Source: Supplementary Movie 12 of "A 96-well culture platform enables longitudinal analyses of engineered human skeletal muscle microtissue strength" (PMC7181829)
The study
The authors grow small 3D muscle tissues (hMMTs) from primary human myogenic progenitor cells in fibrinogen-based hydrogel. Each silicone (PDMS) well has two flexible vertical micro-posts that anchor the tissue. They film the posts during stimulation and convert post displacement to contractile force.

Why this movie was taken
It belongs to a test of compounds with known effects on muscle. Tissues received vehicle (control; DMEM in the movie legend, 10 mM HCl in the figure legend) or IGF-1 (100 nM, added daily) from Day 7 to Day 14 of differentiation, and were filmed on Day 14 during 20 Hz electrical stimulation, used to evoke tetanus contractions. A title card is followed by two representative bright-field clips, control and IGF-1. There is no fluorescent marker; colour carries no information. Filmed with an iPhone SE through a 10X microscope objective, giving a round field. No clock or scale bar is seen in the frames checked; playback speed is uncertain.

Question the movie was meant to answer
Does the micro-post move during stimulation, and does the extent of its movement differ between control and IGF-1-treated tissues?

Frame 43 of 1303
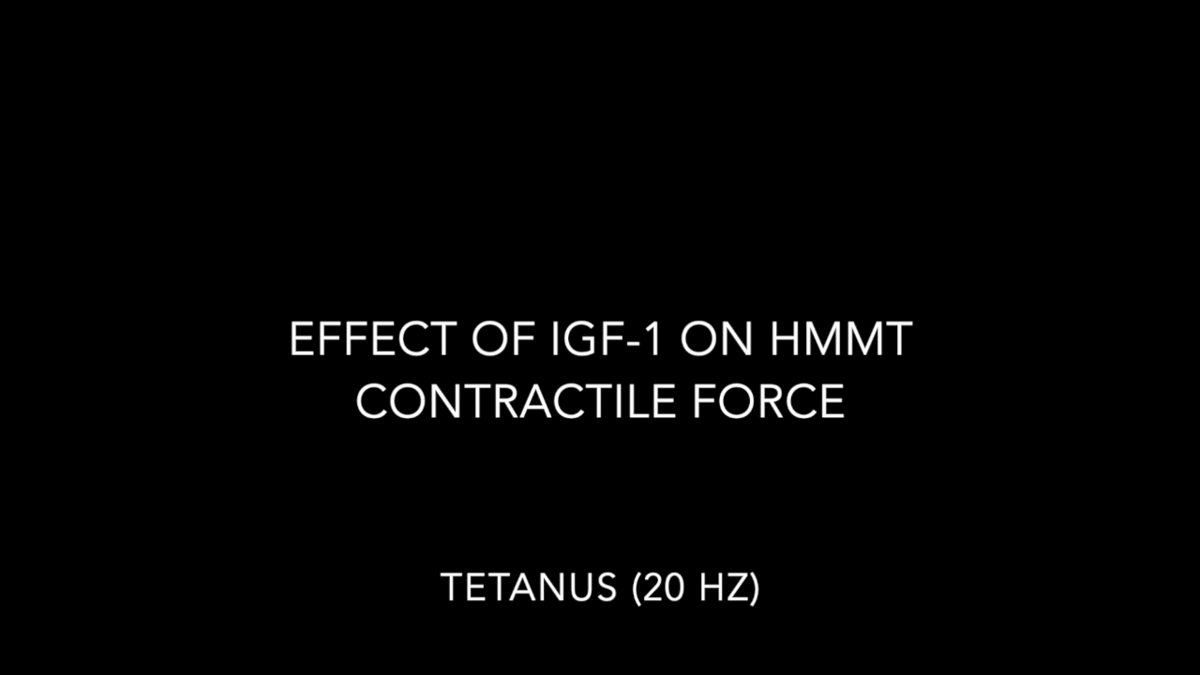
The system is a small engineered human muscle: multinucleated myotubes, formed by fusion of primary myogenic progenitors in a fibrin-based gel and anchored at each end to a flexible silicone post. In skeletal muscle generally, a field pulse depolarises the myotube membrane, voltage sensors open calcium release channels in the sarcoplasmic reticulum, and calcium binding to troponin lets myosin pull on actin. The sarcomeres shorten, the tissue pulls its posts inward, and each post bends until its elastic resistance balances the pull, so its displacement reads out force. At 20 Hz, pulses arrive every 50 ms, probably before calcium is cleared and the myotubes relax, so twitches should fuse into a sustained tetanus, with the post held deflected rather than flickering.

The experiment asks whether a week of IGF-1 makes this pull stronger. In other muscle systems IGF-1 acts through PI3K, Akt and mTOR to raise protein synthesis and restrain breakdown, so treated myotubes may carry more contractile protein; better calcium handling or fusion could also contribute.

No tissue is visible yet: the title card names only IGF-1, contractile force and 20 Hz tetanus, so the muscle's resting state and response remain unknown.

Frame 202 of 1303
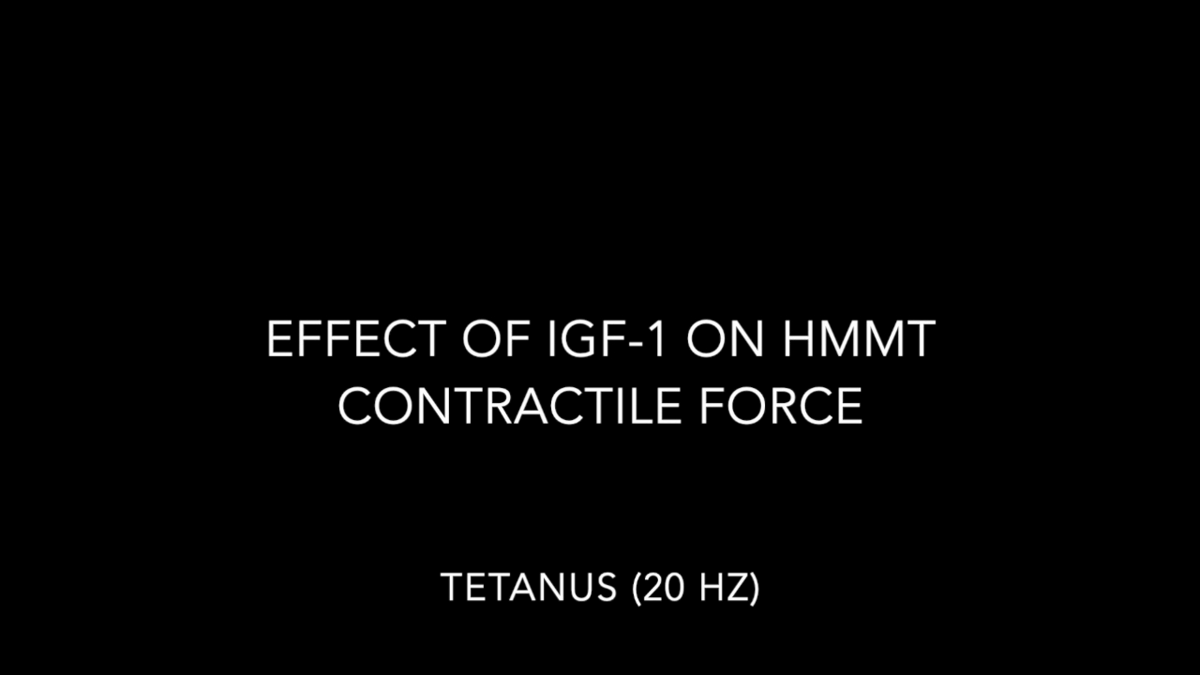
The muscle tissue is still out of view, since only the title card has played over this interval, so nothing yet shows the myotubes at rest, being stimulated or pulling on a post. The baseline that matters for both tissues is therefore still missing.

When the clips begin, the resting post will need careful reading, because engineered muscles generally hold some passive tension from gel compaction and cell traction, and a post may already lean inward before any pulse. Only the extra displacement during stimulation would report active, calcium-driven crossbridge force. A larger excursion after IGF-1 would fit stronger myotubes, but it would not by itself separate more contractile protein from better calcium release, or from more or better aligned myotubes, and one representative tissue per condition cannot show how much tissues vary.

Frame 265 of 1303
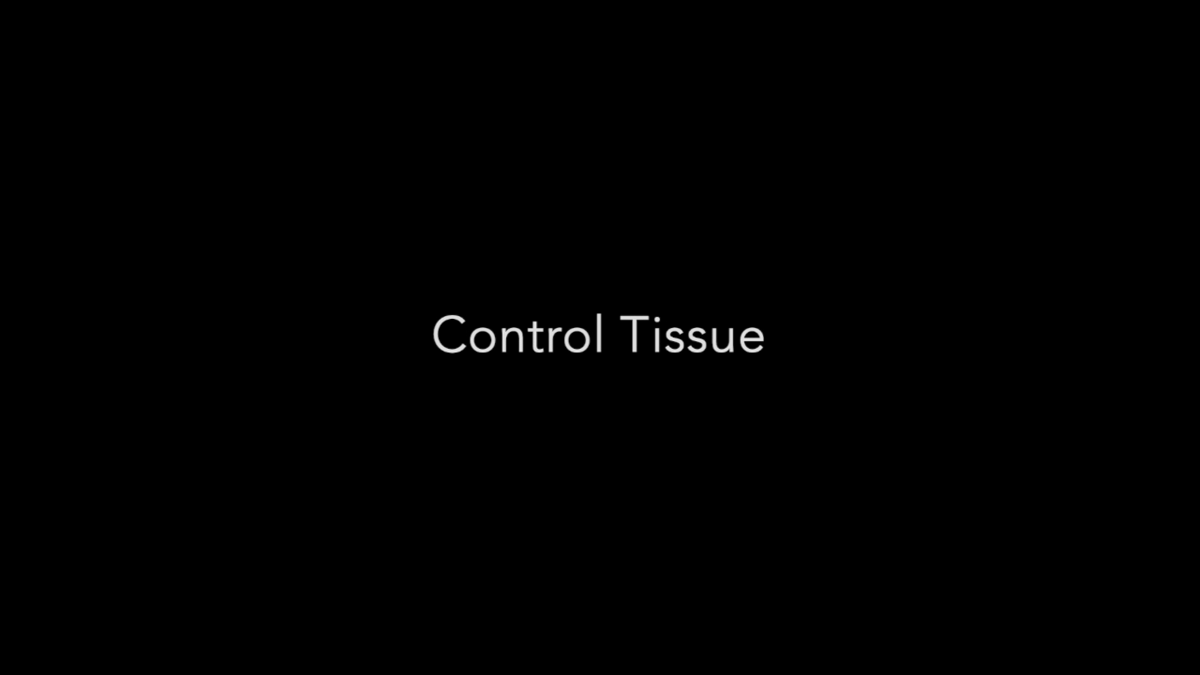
The untreated muscle comes first: the card now reads "Control Tissue", so the next clip should show a vehicle-treated tissue at Day 14, although no myotubes or post are in view yet and nothing about its contraction can be read.

This tissue sets the reference for what the myotubes achieve without added IGF-1. It is probably not a state free of growth signalling, because differentiating myogenic cells are known to make their own IGFs, and differentiation media often contain insulin, which at high doses can also activate the IGF-1 receptor. If so, the control already has some Akt–mTOR drive, and IGF-1 would be adding to it, which could limit the difference between the two tissues. A control post that moves under stimulation would show that these myotubes couple excitation to contraction unaided; one that stays still could mean weak myotubes, poor anchorage or failed stimulation.

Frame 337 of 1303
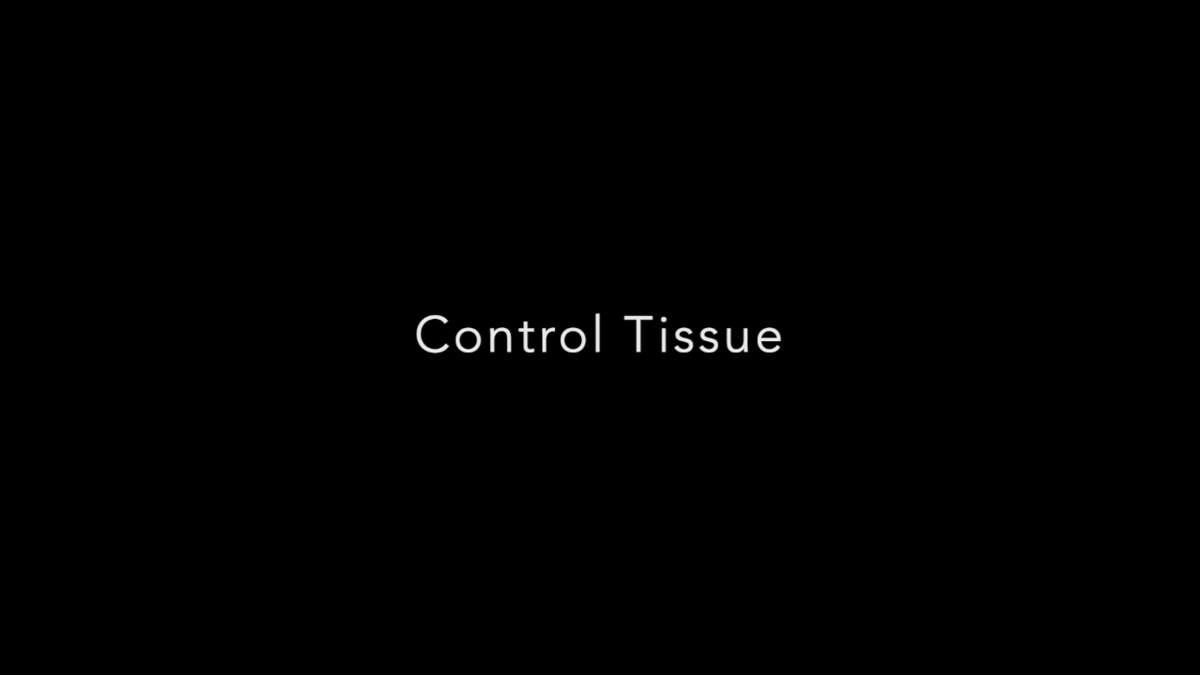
The control muscle remains out of view: only its label has been shown over this interval, so the myotubes have neither been seen at rest nor been seen to contract, and nothing about their force can be read yet.

When the tissue appears, the time course of its pull will say as much as its size. In skeletal muscle generally, a fused tetanus rises over tens to hundreds of milliseconds as calcium saturates troponin and crossbridges stretch the elastic elements in series with them, then holds a plateau. Cultured human myotubes are often immature, with sparse T-tubules and slow calcium reuptake, so this one will probably rise and relax slowly. A post that drifts back while pulses continue would suggest falling calcium release or failing excitation; a post that returns to its start only after the pulses end would confirm that the displacement was active contraction rather than lasting gel deformation.

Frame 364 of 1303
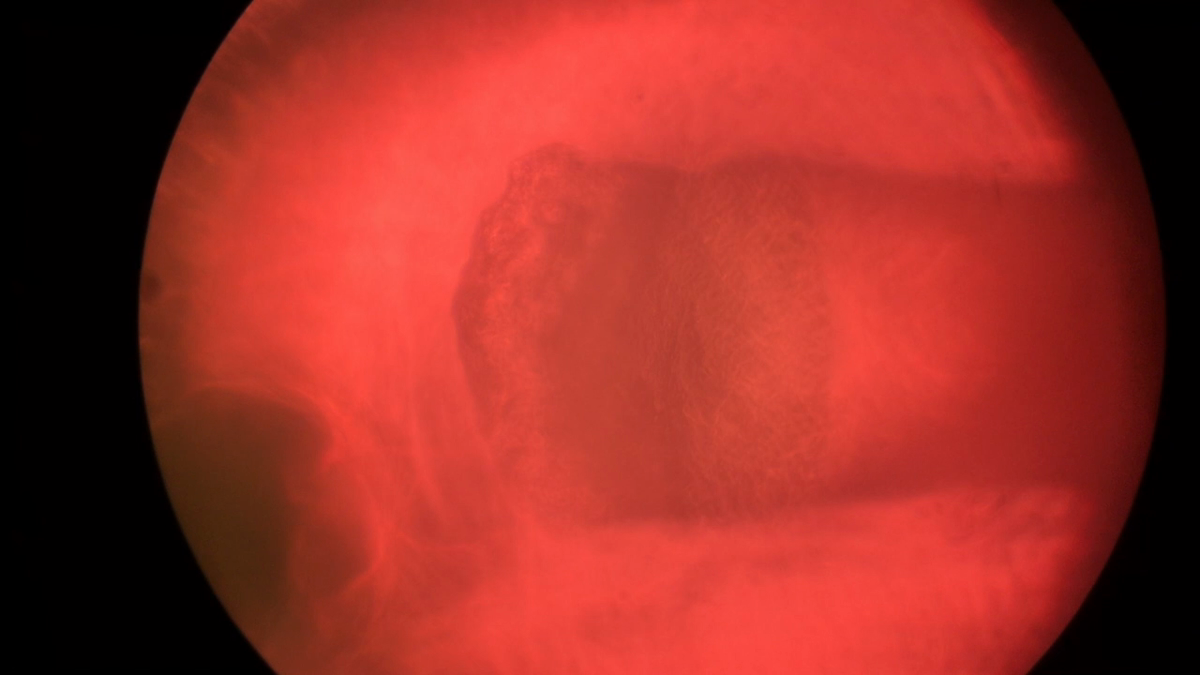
The control muscle is now in view at its anchorage, where the tissue probably wraps around one silicone post before passing its pull into it. The sharply bounded block with a rough end is most likely the post, and the hazy material around it is probably tissue; faint streaks curve past the rough end, as expected if cells and matrix loop around the anchor. In other anchored gels, cells compact the matrix and align along the lines of tension, so myotubes usually come to lie along the axis between the posts, letting their forces add. Here the tissue is too thick and out of focus to resolve single myotubes or striations, so alignment and maturity cannot be judged.

This single view cannot show whether the myotubes are resting or already contracting. The rough post edge and its grainy surface give landmarks: if they shift together toward the opposite post, that will report tissue force.

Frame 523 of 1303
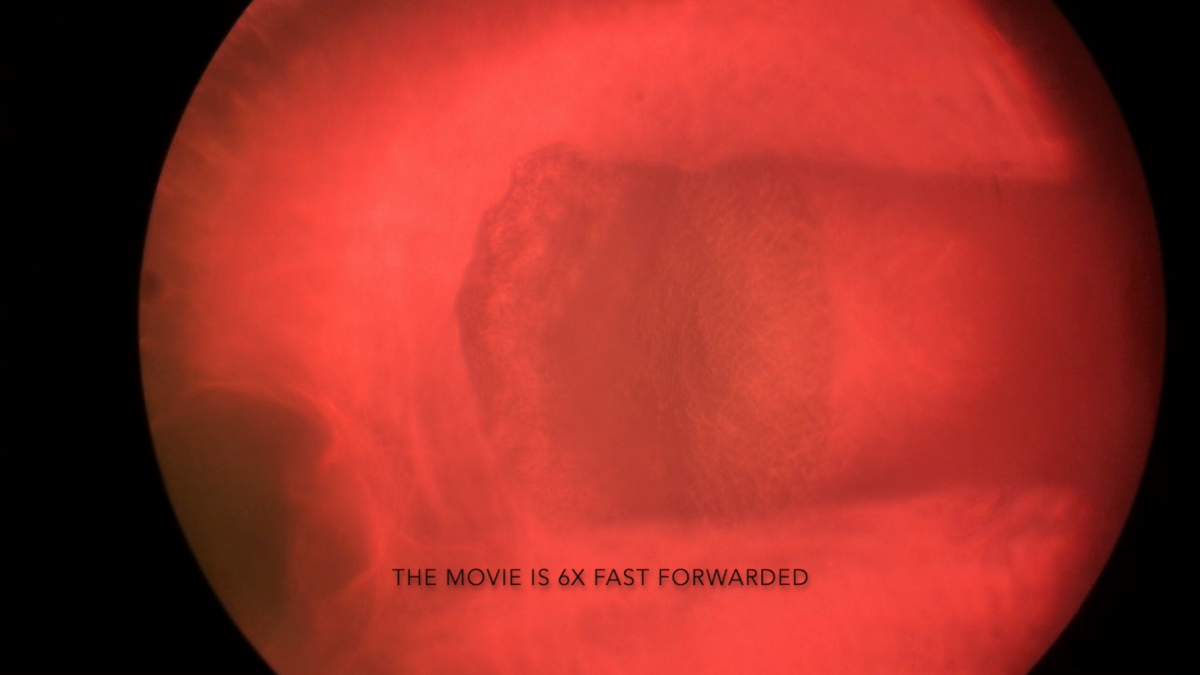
The control myotubes pull on their post and let go twice. The rough post end shifts along the tissue arms, presumably toward the opposite post, by about a sixteenth of the post's width, recoils, then shifts again by about an eighteenth and is now almost back at its start. Because the dark region beside the tissue stays put, the post itself is bending, not the whole view drifting.

This on-off pattern fits separate tetanic trains: calcium floods the myotubes during the pulses and crossbridges bend the post; then calcium is pumped back into the sarcoplasmic reticulum and the elastic post recoils, re-stretching the tissue. The near-complete return argues against lasting gel deformation. The second pull is about a tenth smaller than the first, which could be early fatigue, but two pulls are too few to call a trend.

The earlier view was the resting position. At the stated 6× playback, the frames cannot resolve 50 ms pulses.

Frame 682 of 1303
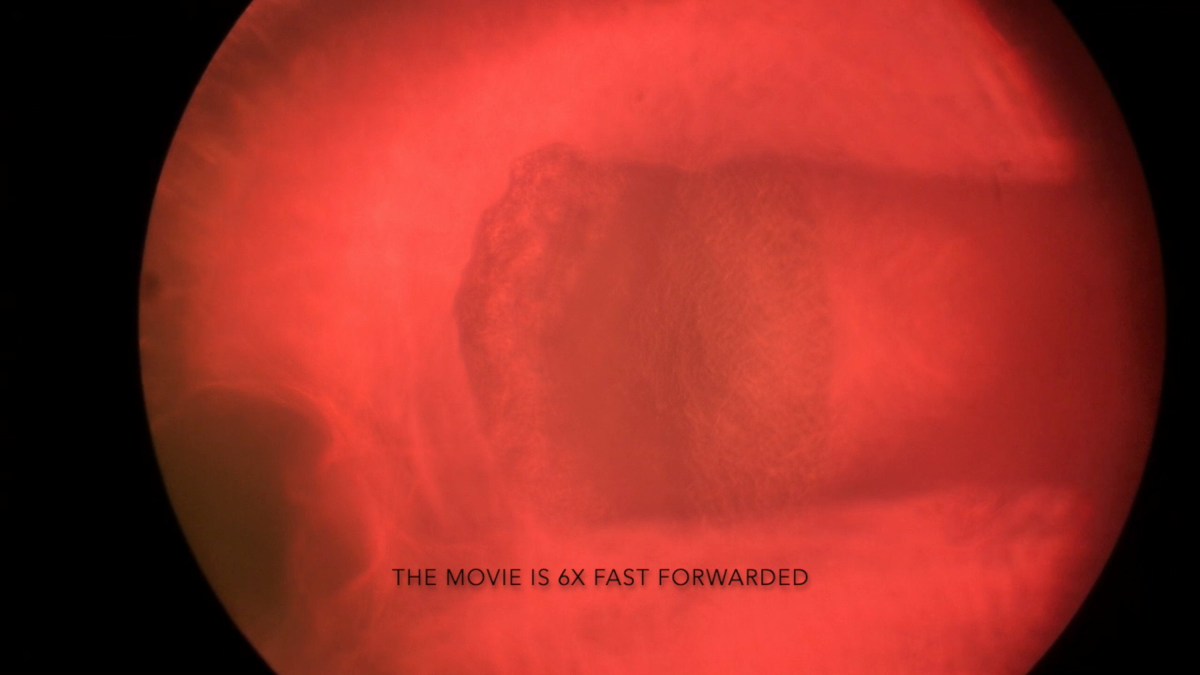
The control myotubes contract and relax twice more, and each pull is weaker than the one before. The rough post end moves along the tissue arms by about a twenty-first of the post's width, then by about a twenty-fourth, and returns close to its start after each, leaving the post at rest now. The grainy marks on the post travel with its edge while the dark region beside the tissue stays put, so tissue force is bending the post.

The fourth pull reaches only about 70% of the first. Because the resting position has barely changed, slippage or lasting gel stretch is unlikely to explain the loss. It looks like fatigue: less calcium released in each train, failing membrane excitation or accumulating phosphate could each lower force, though a drifting stimulus could do the same. Relaxation has not slowed, so calcium clearance seems to keep up. This baseline is reversible but not constant, so the IGF-1 tissue should be compared pull for pull.

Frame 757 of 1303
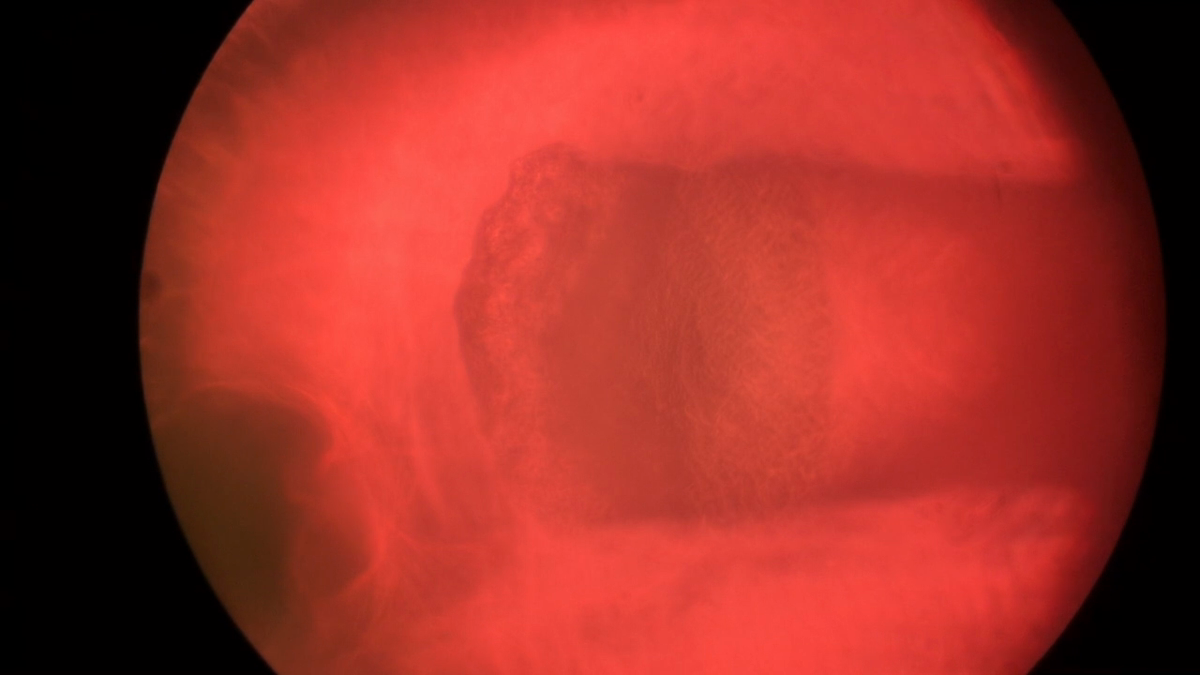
The control myotubes complete a fifth contraction and relaxation, the weakest so far. The post starts at rest, leans along the tissue arms until it has moved about a twenty-eighth of its width, then recoils almost to its starting position and stays there, while the dark region beside the tissue stays put. The peak is about 60% of the first pull.

The myotubes build tension gradually and are still creeping upward when they let go, so this is not a brief twitch; calcium and crossbridge force probably build up across a train of pulses while elastic and viscous tissue in series is stretched. The graded return fits calcium reuptake with some viscous delay from the gel; these cannot be separated.

Force has now fallen at every train, although the post still comes back almost to the same place. That fits progressive fatigue of excitation or calcium release better than loss of anchorage, but a weakening stimulus cannot be excluded.

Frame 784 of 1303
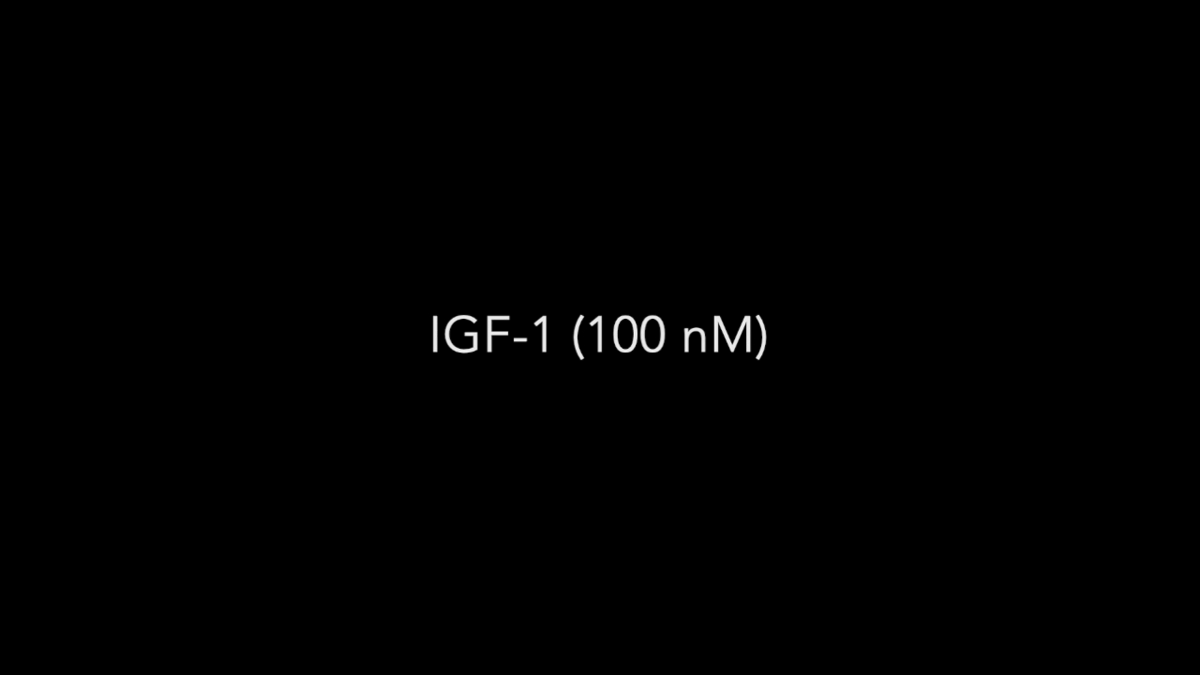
The control muscle's record ends with its post at rest, and the IGF-1 tissue is only announced, so no treated myotubes have yet been seen resting or contracting.

At 100 nM, IGF-1 is far above the roughly nanomolar affinity of its receptor, so receptors are probably close to saturated unless binding proteins sequester the ligand or it penetrates the tissue poorly. At this dose it may also engage insulin receptors. Because treatment began on Day 7 of differentiation, when much fusion has usually already occurred, any gain would more likely come from growth and maturation of existing myotubes than from extra progenitor division, though some late fusion is possible: in cultured human myotubes, 24 hours of IGF-1 raised both diameter and nuclei per myotube (PMC5690393). A week of constant exposure could also blunt signalling through feedback loss of IRS-1.

The benchmark is the control's reversible pull, which fell from about a sixteenth to a twenty-eighth of the post's width over five trains. Comparing forces assumes equal post stiffness and tissue height on the post. The 6× playback speed is stated on the clip but cannot be checked here.

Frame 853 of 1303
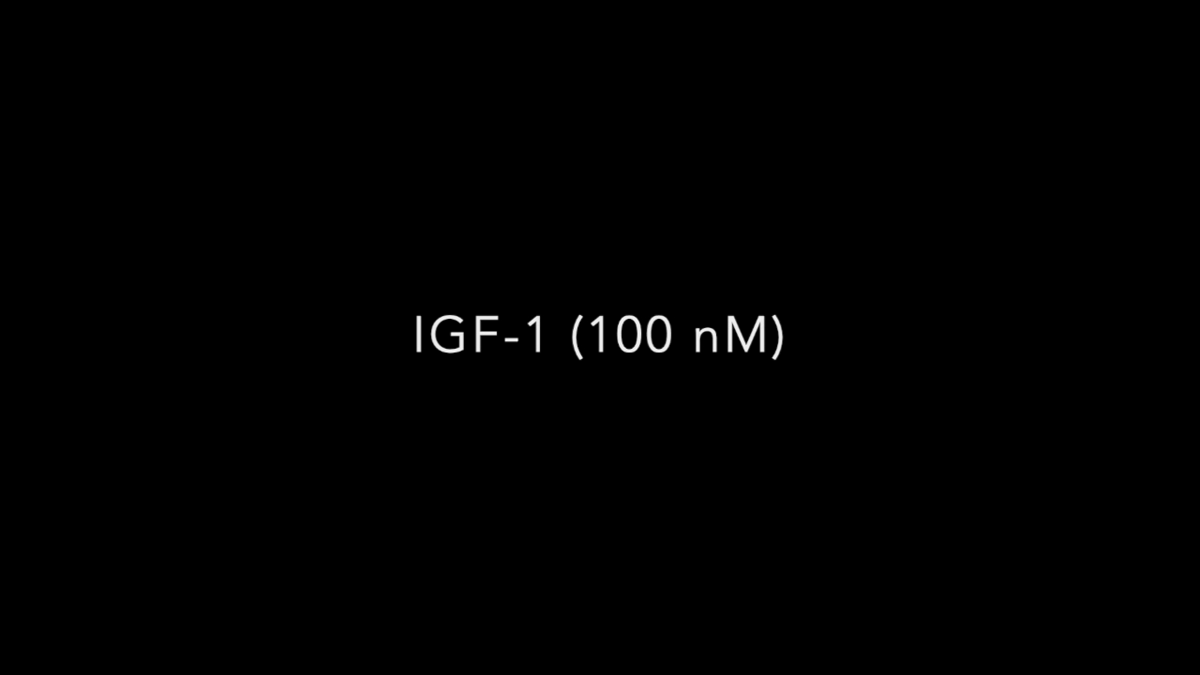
The IGF-1-treated muscle is still out of view. Only its label has been shown over this interval, so its myotubes have not been seen at rest or contracting, and the comparison with the control remains open.

When it appears, the shape of its pull may hint at how any gain arose. Force adds across myofibrils lying side by side, so thicker myotubes with more parallel myofibrils would mainly enlarge the peak displacement and leave its time course much the same. Changed calcium release or reuptake would more likely also alter how quickly the post moves and recoils, although sparse frames and uncertain playback speed may hide this. A post that rests further inward would instead suggest higher passive tension, perhaps from non-muscle cells or matrix, but its unloaded position is not known here.

